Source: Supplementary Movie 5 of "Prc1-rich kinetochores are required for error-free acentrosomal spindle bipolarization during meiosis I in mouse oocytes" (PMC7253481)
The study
The authors delete the gene for Ndc80, a kinetochore protein that anchors spindle microtubules, in mouse oocytes, and use live imaging to test what kinetochores do when a spindle forms without centrosomes.

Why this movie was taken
It compares three oocytes in meiosis I, all from Ndc80 f/f Zp3-Cre females (Ndc80-deleted). Left, "-": apparently no add-back construct. Middle, "+Ndc80-WT": full-length Ndc80 expressed from injected mRNA. Right, "+Ndc80dN/Nuf2dN": C-terminal fragments of Ndc80 and its partner Nuf2, which lack the microtubule-binding head domains and the Ndc80 loop domain but keep the parts that bind Spc24 and Spc25. Green is EGFP-Map4 (microtubules); magenta is H2B-mCherry (chromosomes). Frames are confocal z-projections (the methods give 11 planes, 4 µm apart), about 5 min apart. The printed clock (h:min:s) runs from 0 to about 7 h 25 min; zero is probably nuclear envelope breakdown, but this is not stated for the movie. No scale bar is shown.

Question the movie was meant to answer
How do the shape of the microtubule mass and the positions of the chromosomes change over time in each of the three conditions?

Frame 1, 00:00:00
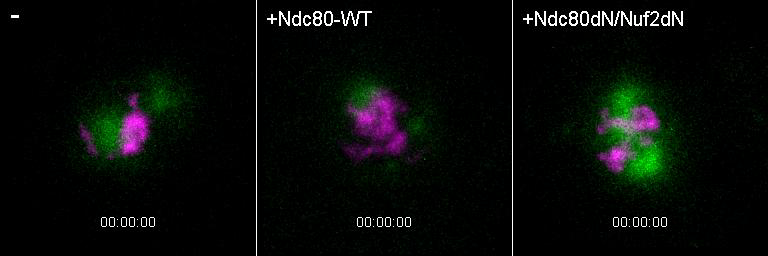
Each of these mouse oocytes is entering meiosis I and must build a bipolar spindle without centrosomes. In normal mouse oocytes, acentriolar microtubule-organizing centres and chromatin-driven nucleation produce a ball of microtubules around the chromosomes. Motors and crosslinkers then sort it into an elongated, two-poled array, while the paired homologues (bivalents) gather at its equator. Kinetochores join this array through the Ndc80 complex: the Ndc80 and Nuf2 heads grip microtubules, while Spc24 and Spc25 hold the complex at the kinetochore. Removing Ndc80, then adding back either the full protein or headless Ndc80/Nuf2, asks whether kinetochores help shape the spindle, and whether they need to grip microtubules to do so.

At clock zero no oocyte has a bipolar spindle, and the chromosomes are not aligned, which fits a stage soon after nuclear envelope breakdown. EGFP-Map4 reports only diffuse microtubule clouds beside or among the chromosomes. The oocyte without add-back has one large chromosome clump, a few outlying chromosomes and two separate faint clouds. The Ndc80-WT oocyte has a loose chromosome cluster with little polymer, whereas the headless-fragment oocyte already has brighter microtubule patches between its chromosome groups. That difference may reflect slightly different timing or reporter expression, so it cannot yet be credited to the constructs.

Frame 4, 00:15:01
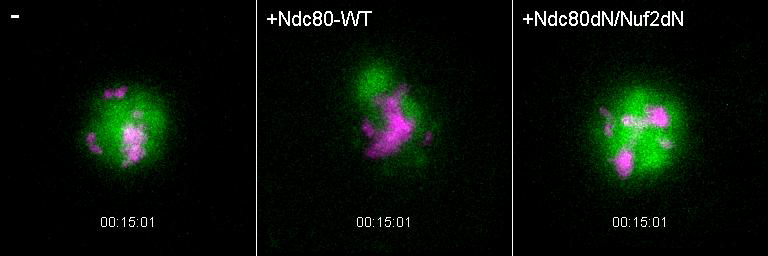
Microtubule assembly outpaces pole formation here: two of the three oocytes now have a rounded microtubule ball with no axis. In the oocyte without add-back, the two EGFP-Map4 clouds have merged step by step into one ball. In the headless-fragment oocyte the patches have spread and joined around the chromosome groups. Rising nucleation near chromatin and at microtubule-organizing centres, with crosslinking of neighbouring arrays, probably drives this. Neither merger needed full-length Ndc80.

As the balls fill in, some chromosomes end up at their edges. In the oocyte without add-back, a small group beside the main clump has moved away to the rim, probably pushed by growing microtubules or chromosome-arm motors. Normal mouse oocytes also carry chromosomes to the surface early on, so this is not yet a defect, and projection hides depth.

The Ndc80-WT oocyte lags: its main microtubule cloud has become brighter and more distinct but still sits beside the chromosome mass. A later start could explain this as well as Ndc80 could.

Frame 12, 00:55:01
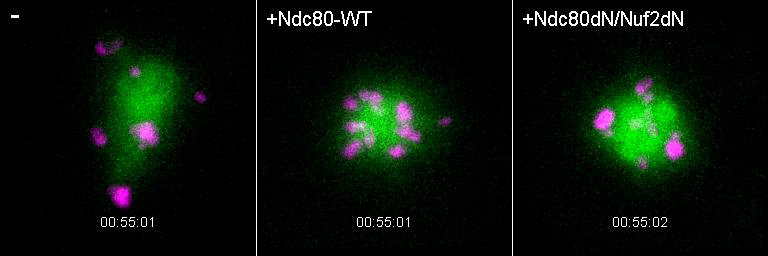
Chromosomes in all three oocytes are being driven outward, but they differ in how well they stay with the microtubule mass. In the Ndc80-WT oocyte, the cluster loosens into separate chromosomes that ring a central microtubule ball, resembling the early chromosome belt of normal mouse oocytes. Its earlier lag in ball formation has closed, which fits a late start. One outlier drifts away until about 40 min, then moves partway back, perhaps pulled by restored kinetochore attachments.

Without add-back, the main clump is pushed to the edge, then splits between 40 and 50 min, and one part ends far outside. Other chromosomes also leave the ball, whose microtubules now stretch faintly toward the expelled clump. Chromosome arms are probably being pushed without kinetochores to hold them.

The headless-fragment oocyte carries large clumps to opposite rims, yet its ball stays compact. This hints that microtubule gripping by Ndc80 is dispensable for compactness, though no mass is clearly bipolar yet.

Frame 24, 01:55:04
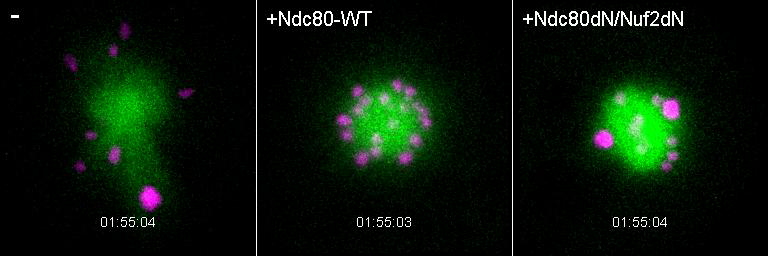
All visible chromosomes in the Ndc80-WT oocyte now stay with the microtubule mass, as expected if restored kinetochores help hold them. Its outlier rejoins by 01:05, and the clusters resolve into single, evenly spaced bodies, probably bivalents, around a still-round ball. They may form a belt seen face-on or coat a sphere; the projection cannot separate these. In normal mouse oocytes chromosomes also travel over the ball's surface before it elongates [PMC12457643], so firm end-on gripping need not be what keeps them there.

Without add-back, EGFP-Map4 reports a weak, spreading mass whose extension toward the expelled clump thickens into a broad tail, with the clump staying at its tip. Chromatin-driven nucleation probably helps sustain this tail. A second large clump slips from the ball to its edge by 01:35 but is no longer distinct at 01:55; whether it merged, dispersed or left the imaged depth is unclear.

The headless-fragment ball stays compact and brightens. From about 01:30 it is slightly oblong, roughly 1.25 times as long as wide, and its long axis and its two large clumps turn together through about 50° in 25 minutes, so the clumps circle the rim because the whole ball turns. They lie across its short axis, possibly the first sign of an equator. Compactness again does not seem to require the microtubule-gripping heads, although chromosome distribution remains uneven.

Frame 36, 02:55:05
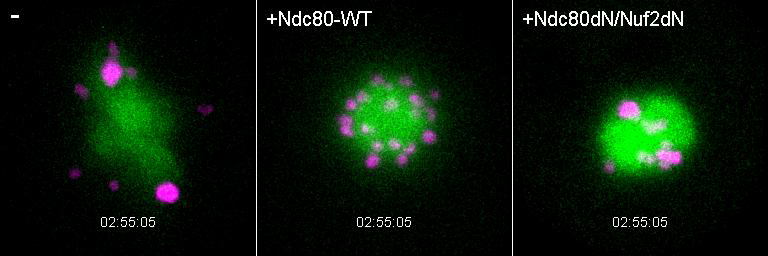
The headless-fragment oocyte is the first to show signs of bipolarity, before the Ndc80-WT oocyte. Its EGFP-Map4 mass lengthens to about 1.4 times its width by 02:30 and, with its chromosomes, turns through some 80–95° in the hour, so the two large clumps stay across the emerging short axis. By 02:55 two lobes flank a rough chromosome band, while the clump at one end loosens into smaller bodies. Motors and crosslinkers are probably sorting microtubules into opposed halves. If so, the kinetochore contribution does not need the gripping heads: in mouse oocytes Ndc80–Nuf2 recruits the antiparallel crosslinker PRC1 to kinetochores [PMC12214816], and the fragments might retain this.

The oocyte without add-back still has no organized poles. Its second large clump reappears over the ball at 02:00 and moves to the far edge by 02:15, so it had probably left the imaged depth rather than dispersed. As the first clump moves outward, its tail thins; between 02:35 and 02:45 that clump jumps back, and a neighbouring chromosome then seems to join it. Length here follows scattered chromatin more than any stable axis.

The Ndc80-WT mass stays round, its chromosomes still spread around it, though one slips just outside it between about 02:25 and 02:45.

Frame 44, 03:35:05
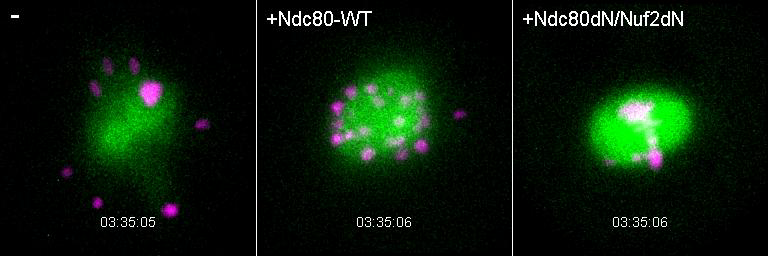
The headless-fragment oocyte now has a recognizable spindle axis. Its EGFP-Map4 mass smooths from two lobes into a lengthening ellipsoid, while the large rim clump moves inward and joins the other chromosomes in a band across the short axis. Opposed microtubule halves are probably pushing apart around this band. Ndc80's gripping heads therefore seem dispensable for elongation and rough alignment, although a few chromosomes remain at the edge.

Without add-back, length still does not settle along one axis. The distal clump looks double at 03:00 and is much smaller by 03:05, so part probably separated or left the imaged depth, and its tail fades. Microtubules then concentrate into an oblique bar in a new direction, with the other large clump near one end rather than across its middle.

The Ndc80-WT mass stays round until about 03:20, then bulges beyond its chromosomes and is about 1.3 times as long as wide by 03:35, so it too is starting to elongate. One chromosome has drifted away since about 03:05, so full-length Ndc80 does not retain every chromosome continuously.

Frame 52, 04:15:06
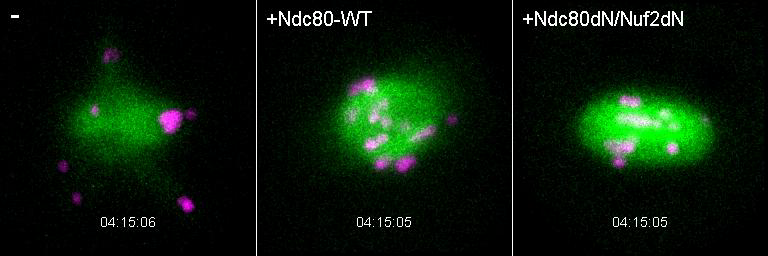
Poles and chromosome alignment are coming apart in the headless-fragment oocyte: its spindle lengthens by nearly a quarter while its chromosome band loosens. From about 04:00 the large clump breaks up, and by 04:10 many chromosomes are strung along the long axis, with one near a spindle end. Microtubule sliding probably continues without gripping heads, but arm forces alone may not hold chromosomes at the equator. This weakens my earlier suggestion that the heads are dispensable for rough alignment.

The Ndc80-WT oocyte elongates but does not hold that shape in view. Its mass reaches about 1.4 times its width at 03:45–03:50, then looks rounder, near 1.2, by 04:05; the new axis may have tilted into depth, or the elongation may have been lost. Meanwhile chromosomes leave one side and gather into a loose band, with microtubules extending beyond it. Several bodies look elongated across that band at 04:15, perhaps bivalents stretched by kinetochore pulling. The outlier moves back toward the mass in the last five minutes.

Without add-back, the bar turns and its large clump ends up at one end. Faint microtubule extensions reach toward other scattered chromosomes, so the mass has several projections rather than two organized poles.

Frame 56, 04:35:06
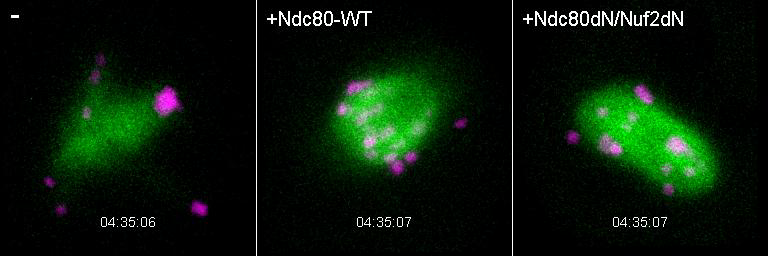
The headless-fragment oocyte now holds a clear spindle axis without a chromosome equator. Its EGFP-Map4 ellipsoid turns and grows about a sixth longer, to more than twice its width, while the chromosome string along its axis persists until 04:25, then breaks up. By 04:35 most chromosomes lie in two uneven groups toward opposite ends, and one has slipped outside. This superficially resembles anaphase, but stragglers at the sides and the lack of a preceding aligned plate make drift along sliding microtubules more likely. Bipolar sorting thus seems not to need the gripping heads, whereas holding chromosomes mid-spindle probably needs something the fragments lack: the heads, or the Ndc80 loop, which in human cells supports end-on attachment [PMC3601998].

In the Ndc80-WT oocyte, chromosomes stay banded on one side of a broad, nearly round mass. Several stretch in parallel across the band by 04:35, which supports bivalents under kinetochore tension. The outlier's return was brief: it jumps away by 04:20 and stays out.

Without add-back, the mass swings to a new oblique axis, drawn out between the large clump and scattered chromosomes opposite. A third projection carries a short file of chromosomes, so the mass still lacks two organized poles.

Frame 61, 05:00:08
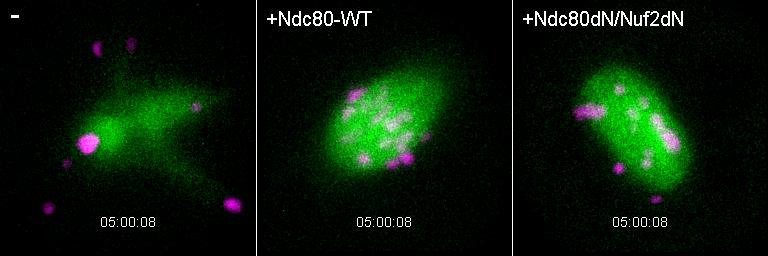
The Ndc80-WT oocyte elongates again, this time clearly in the plane of view: from about 04:40 its EGFP-Map4 mass draws out step by step to about 1.5 times its width, with chromosomes in a broad oblique band across it. Microtubules extend beyond both sides of the band, and several chromosomes stretch along the long axis, as expected if opposed halves pull on bivalents. Restored kinetochore attachments probably hold this equator while sliding motors elongate the array. The outlier returns to the spindle's edge between 04:50 and 05:00.

The headless-fragment spindle keeps its two-ended shape but looks about an eighth shorter as it turns, through contraction or tilt. Its two end groups do not keep separating: chromosomes from an edge clump move along one flank toward the large clump, while the lone outlier meets another group, which now protrudes sideways. This further favours drift over anaphase.

Without add-back, the large clump disappears from one end by 04:40, and a clump emerges at the opposite end from 04:45. It may be the same clump carried around through unimaged depth. Microtubules now branch toward several chromosome sites, so no single axis holds.

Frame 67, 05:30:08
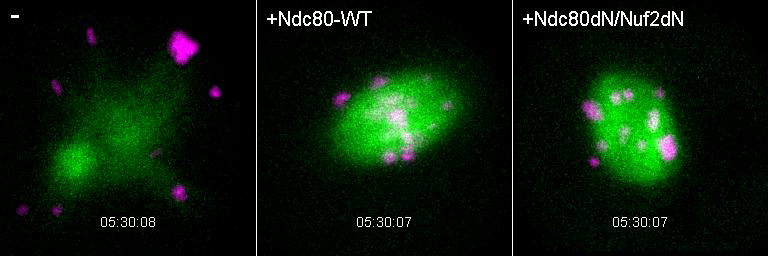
The Ndc80-WT oocyte now combines a spindle axis with chromosome alignment. Its EGFP-Map4 oval lengthens only slightly until about 05:20 and ends near its starting length, while scattered chromosomes gather into a tighter band across its middle by 05:30. Restored kinetochore attachments are probably centring bivalents while motors keep the two halves apart. Alignment is incomplete: one chromosome moves just outside the spindle, and another sits near one end.

The headless-fragment spindle becomes steadily shorter and broader, losing about a sixth of its length, either by shrinking or by tilting into depth. Its chromosomes stay scattered, with the large clump still on one flank, so no equator forms even as the other oocyte aligns.

Without add-back, the large clump fades over the bright microtubule focus by 05:15, and a clump appears at the opposite end from 05:20. This repeated exchange suits either a tumbling array carrying two clumps or one moving clump. A microtubule bar stretches toward the newcomer, then disperses by 05:30. The opposite focus persists without a visible large clump, so microtubules can concentrate locally without forming a stable two-poled spindle.

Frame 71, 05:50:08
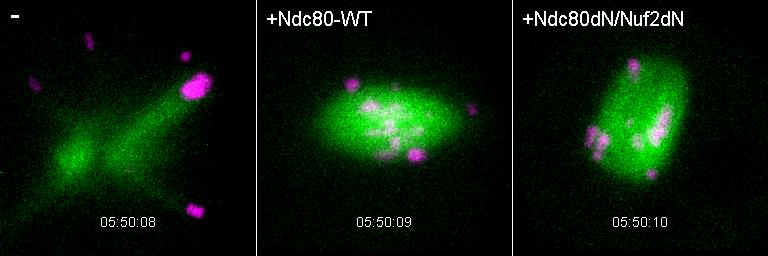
Without Ndc80, microtubules keep organizing around scattered chromatin instead of settling on two poles. The dispersed bar re-forms by 05:35 as an arm toward the large clump, then lengthens and narrows, while the clump stretches along it by 05:50. A second arm reaches the smaller clump, and a third extends toward chromosomes that leave the field after 05:45. Chromatin-driven nucleation and bundling probably build these arms. The bright focus persists beside their junction, so the array is multipolar.

The Ndc80-WT spindle turns, narrows and tapers at its ends, reaching almost 1.9 times its width by 05:40, while most chromosomes hold a central band, as expected if kinetochore attachments resist outward drift. Yet one chromosome passes beyond an end by 05:45, and others remain at the edge.

The headless-fragment spindle rounds up further until about 05:40, then partly re-elongates as it turns, which favours tilting over lasting shrinkage. Its chromosomes collect mostly on opposite flanks, with a few between them forming a loose, off-centre band and others near both ends. Some gathering therefore occurs without gripping heads, but not stable alignment.

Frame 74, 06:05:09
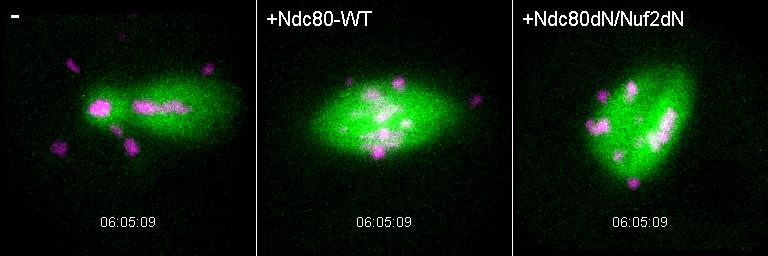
Without Ndc80, the array gathers into a more compact form but still does not build an equator. The large clump moves inward along its arm by 05:55, then stretches into a file along the array's long axis while microtubules thicken around it. A second large clump emerges over the opposite focus and is prominent by 06:00. Seeing both at once favours a tumbling array carrying two clumps, and means that focus may not have been chromosome-free earlier, as I suggested. Crosslinking probably draws the arms together, but several chromosomes remain outside and the two ends stay unequal.

The Ndc80-WT spindle keeps its length and axis while its band becomes squarer to that axis. Chromosomes at its edges now lie nearer the midplane, consistent with kinetochore-driven centring, though one remains beyond an end.

The headless-fragment spindle remains two-ended, but the flank group opposite its large clump spreads apart. The loose gathering at 05:50 was therefore not the start of stable alignment.

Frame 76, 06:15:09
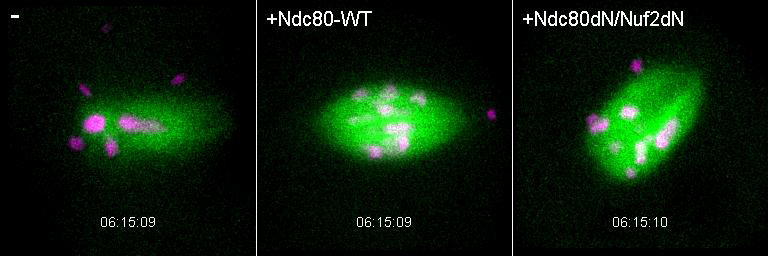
Without Ndc80, chromosomes now gather toward one end of the array rather than its middle. Several outlying chromosomes draw in around the end holding the two large clumps, some halving their distance from it, while the file trailing from the inner clump shortens. EGFP-Map4 brightens at 06:10 and falls back by 06:15, leaving a long, nearly chromosome-free taper on the other side. Microtubule crosslinking or minus-end-directed motors may be pulling chromosomes inward, although tilting into depth could also shorten the array. Either way, it looks lopsided rather than bipolar.

The headless-fragment spindle turns and becomes slimmer, with chromosomes moving in opposing directions. A body separates from the large clump and shifts toward the nearer end, another slips outside the opposite flank, and one at the tip moves back inside. Such uncoordinated motion fits weak positional control without gripping heads.

The Ndc80-WT spindle rocks but keeps its length. Its central band persists, probably held by kinetochore attachments, yet spreads along one edge, and the outlier stays outside: alignment remains incomplete, with no anaphase separation.

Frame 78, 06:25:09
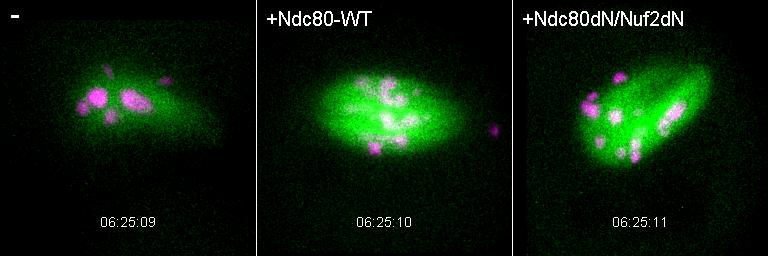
Without Ndc80, the array keeps contracting around its chromosomes instead of spacing them along an axis. The file rounds up into a compact oval clump, and several outlying chromosomes draw closer, including those beside the other large clump. Crosslinkers or minus-end-directed motors could be pulling them in. The chromosome-poor taper swings one way and then the other. EGFP-Map4 loses about a quarter of its total signal by 06:20 and stays low, while H2B-mCherry recovers by 06:25. That may mean less polymer, or a taper partly outside the imaged volume.

The headless-fragment spindle lengthens again by about an eighth, with one end broad and the other tapering. Chromosomes in its interior and on one flank drift toward the broad end, while the large clump, stretched along a dense microtubule bundle on the other flank, edges toward the tapered end. So this spindle keeps extending its long axis but still cannot centre its chromosomes.

The Ndc80-WT spindle holds its length and two tapered ends. Its chromosomes shuffle within the loose central band, and several stretch along the spindle axis, consistent with kinetochore tension. One outlier remains beyond an end, with no anaphase separation.

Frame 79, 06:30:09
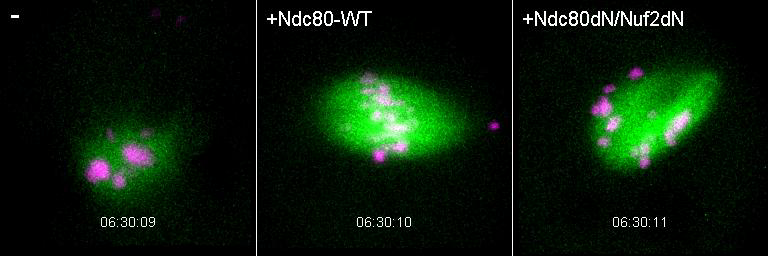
Without Ndc80, the array loses its chromosome-poor taper, and EGFP-Map4 now forms a dim, rounded cloud around the two large clumps. A satellite chromosome merges with, or passes over, the outer clump, and an outlier draws closer to the inner one. Continued inward crosslinking could explain this, as could the taper turning into depth. The whole array is displaced in this step, and two distant chromosomes enter view on the side it moves away from. They may be the distant chromosomes seen beyond that side until about 06:20. If so, the gap to the array has widened, so a field shift alone may not explain the displacement and the array itself may have moved or tumbled.

The Ndc80-WT oocyte improves its alignment: scattered chromosomes close into a narrower, nearly continuous band across the spindle's middle, while its length barely changes. Kinetochore-based centring probably drives this, though one chromosome remains beyond an end.

The headless-fragment spindle keeps its long axis, but an interior chromosome moves farther toward the broad end, where several now line the edge. The large clump stays on its flank, so there is still no equator.

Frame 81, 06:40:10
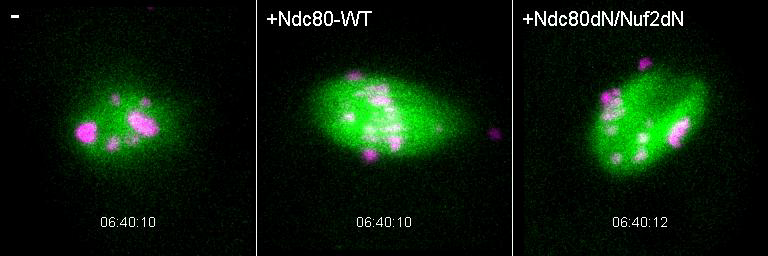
Without Ndc80, the array stays rounded but no longer draws its chromosomes together. The two large clumps move apart, mostly by 06:35, and EGFP-Map4 concentrates between them, while smaller chromosomes remain scattered around. Growing or sliding microtubules may push the clumps apart, though rotation in depth could do the same. The array also shifts back toward a distant chromosome that barely moves, if it is the same one, which suggests that the array itself is moving within the oocyte.

The Ndc80-WT spindle keeps its length, but its narrow band loosens again. One chromosome moves toward an end, another drifts along the edge and a faint one appears near the opposite end. Kinetochores probably still hold most chromosomes centrally, so improved alignment was only temporary.

The headless-fragment spindle shortens and broadens, and its tapered end becomes blunt and forked, perhaps from splaying bundles or tilt. Several chromosomes cluster at the opposite, broad end while the outlier moves farther out, again without an equator.

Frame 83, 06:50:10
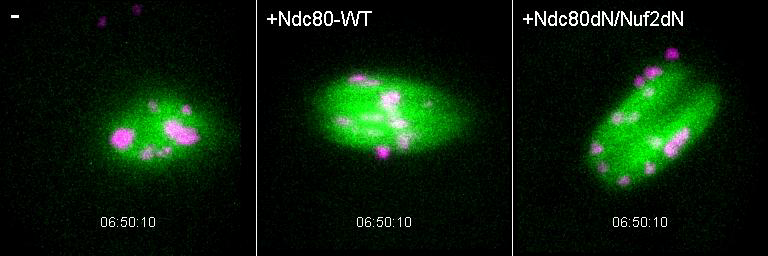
The headless-fragment oocyte re-elongates its spindle by about an eighth without focusing one end or forming an equator. The cleft in that end deepens between two EGFP-Map4 bundles, so splaying, perhaps from sliding without enough pole crosslinking, now seems likelier than tilt alone. Chromosomes clustered on one flank spread into a file along one bundle, some moving toward the forked end with the outlier ahead of them. The large clump stretches along the other bundle. Microtubules or arm motors may be carrying them, with little centring.

The Ndc80-WT spindle keeps its length, but its central band breaks into separate groups as two chromosomes settle on one flank. Several bodies still stretch along the axis, consistent with kinetochore tension. The distant outlier leaves the field, so its disappearance is not evidence of capture.

Without Ndc80, the clumps keep their spacing while EGFP-Map4 brightens around them into a short oval, without clear poles. The array jumps sideways by 06:45 together with its chromosomes, whether by moving within the oocyte or by recentring of the field; its internal arrangement hardly changes.

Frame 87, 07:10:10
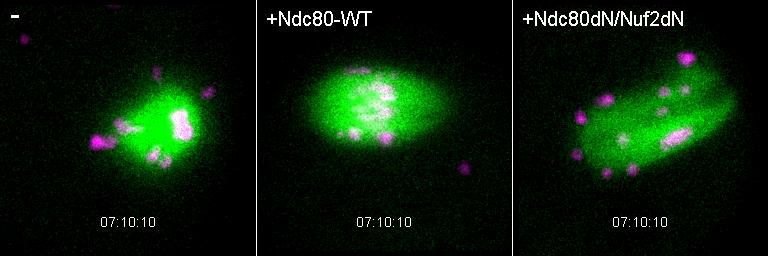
The headless-fragment spindle stretches most in this interval, growing about a sixth longer to twice its width by 07:05–07:10 and matching its earlier maximum, while it turns. It stays forked, but one branch fades by 07:10 as the bundle beside the large clump persists. Chromosomes line the opposite end and cap the fading branch, so weak pole crosslinking and poor centring both continue. In mouse oocytes stable kinetochore attachments limit spindle elongation [PMC12214816], and their probable absence here could allow this.

The Ndc80-WT oocyte instead rebuilds its chromosome band, and its spindle ends up slightly shorter. Separated groups close into a central stack by 07:05, with several bodies stretched along the spindle axis, as expected of bivalents under tension. A body near one end is no longer distinct there by 07:10, the distant outlier re-enters the field and comes closer, and two flank chromosomes remain off the band.

Without Ndc80, microtubules concentrate into a bright, rounded focus, mostly after 07:00, while total H2B-mCherry hardly changes, so better focus is unlikely to be the main cause. The outer clump breaks into a file protruding from it, while smaller chromosomes shift outward. Inward crosslinking may be compacting polymer and squeezing chromosomes out.

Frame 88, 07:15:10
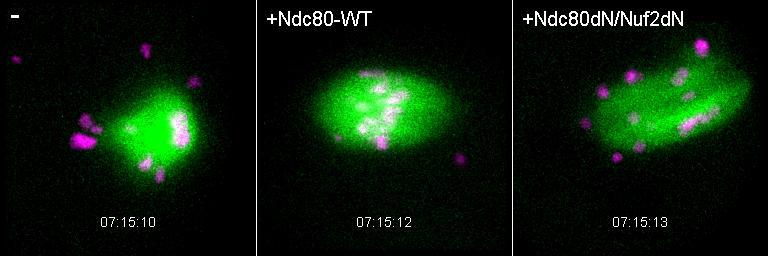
Without Ndc80, the array keeps its microtubules concentrated but loses its grip on chromatin. The file protruding from the bright focus separates from it, leaving a small cluster outside and a short EGFP-Map4 taper pointing toward it. Chromosomes on other sides also move outward while the inner clump stays at the focus's opposite edge. Microtubules or arm motors may be pushing chromatin out while crosslinking holds the polymer together, so this is dispersal rather than anaphase.

The headless-fragment spindle turns and shifts with most of its chromosomes, so much of their apparent movement is shared. Within it, the large clump draws out into a file along the dense bundle toward the forked end, and two interior chromosomes come together. Sliding along bundled microtubules probably stretches the clump, still without centring.

The Ndc80-WT oocyte makes its band more continuous across the spindle as a flank chromosome apparently joins it. Length barely changes, which fits kinetochore-based centring, though a faint flank body and the distant outlier remain unaligned.

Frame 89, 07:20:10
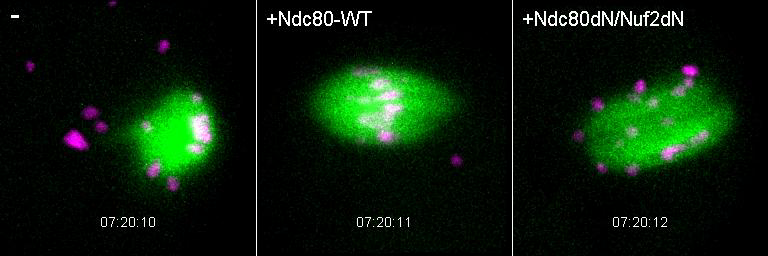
The detached chromatin in the oocyte without Ndc80 is parting further from its microtubules. The array, its inner clump and most nearby chromosomes shift together, but the expelled cluster stays behind and loosens into separate bodies. The EGFP-Map4 taper toward it shrinks as the mass rounds up. Microtubules probably no longer link the cluster to the array, while crosslinking keeps the polymer in one bright focus without two poles.

In the headless-fragment oocyte, the chromosome file splits along the dense bundle: its larger part moves back from the previously forked end, leaving a smaller group nearer that end. The outlier moves toward the spindle edge, where other bodies now lie beside it. The spindle looks shorter and blunter, through tilt or slight contraction, and the fork is no longer clear. Bundled microtubules still redistribute chromosomes without centring them.

The Ndc80-WT spindle and its band barely change. Bodies stretched along the axis still suggest kinetochore tension; the distant outlier remains uncaptured, and the faint flank body is no longer distinct.

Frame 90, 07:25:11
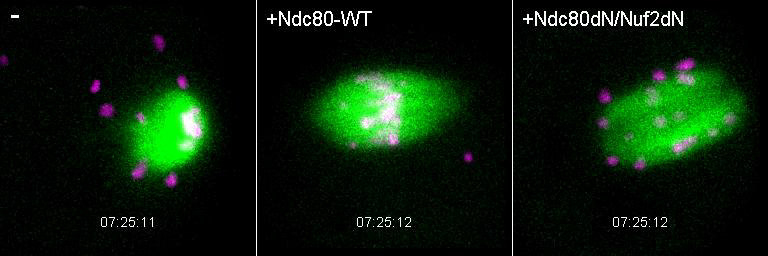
The three oocytes end the recording with different combinations of polarity and alignment. None has entered anaphase, but the recording may simply stop too early for that. The headless-fragment spindle stays two-ended and keeps its dense flank bundle as it shifts with most of its chromosomes, though it shortens a little further. Along that bundle, the smaller chromosome group separates into two bodies, one nearer the spindle end, while the larger group stays in place relative to the bundle. Sliding or motor transport probably separates them, and many chromosomes still line the edges without an equator.

The Ndc80-WT spindle keeps its length and central band. A body reappears at its flank, another lies off the band, and the outlier drifts slightly farther away, so kinetochore-based centring remains incomplete.

Without Ndc80, EGFP-Map4 stays in one bright oval. The expelled cluster's largest body is no longer distinct, perhaps rearranged or out of depth, while another chromosome moves outward from the array's edge.

Together, these oocytes suggest that Ndc80 supports bipolar organization without its gripping heads or loop, whereas alignment needs one or both of those parts; one oocyte per condition cannot prove this. In the study that followed, the same kind of fragments reached kinetochores and partly rescued bipolarity in Ndc80-deleted oocytes [PMC12214816].

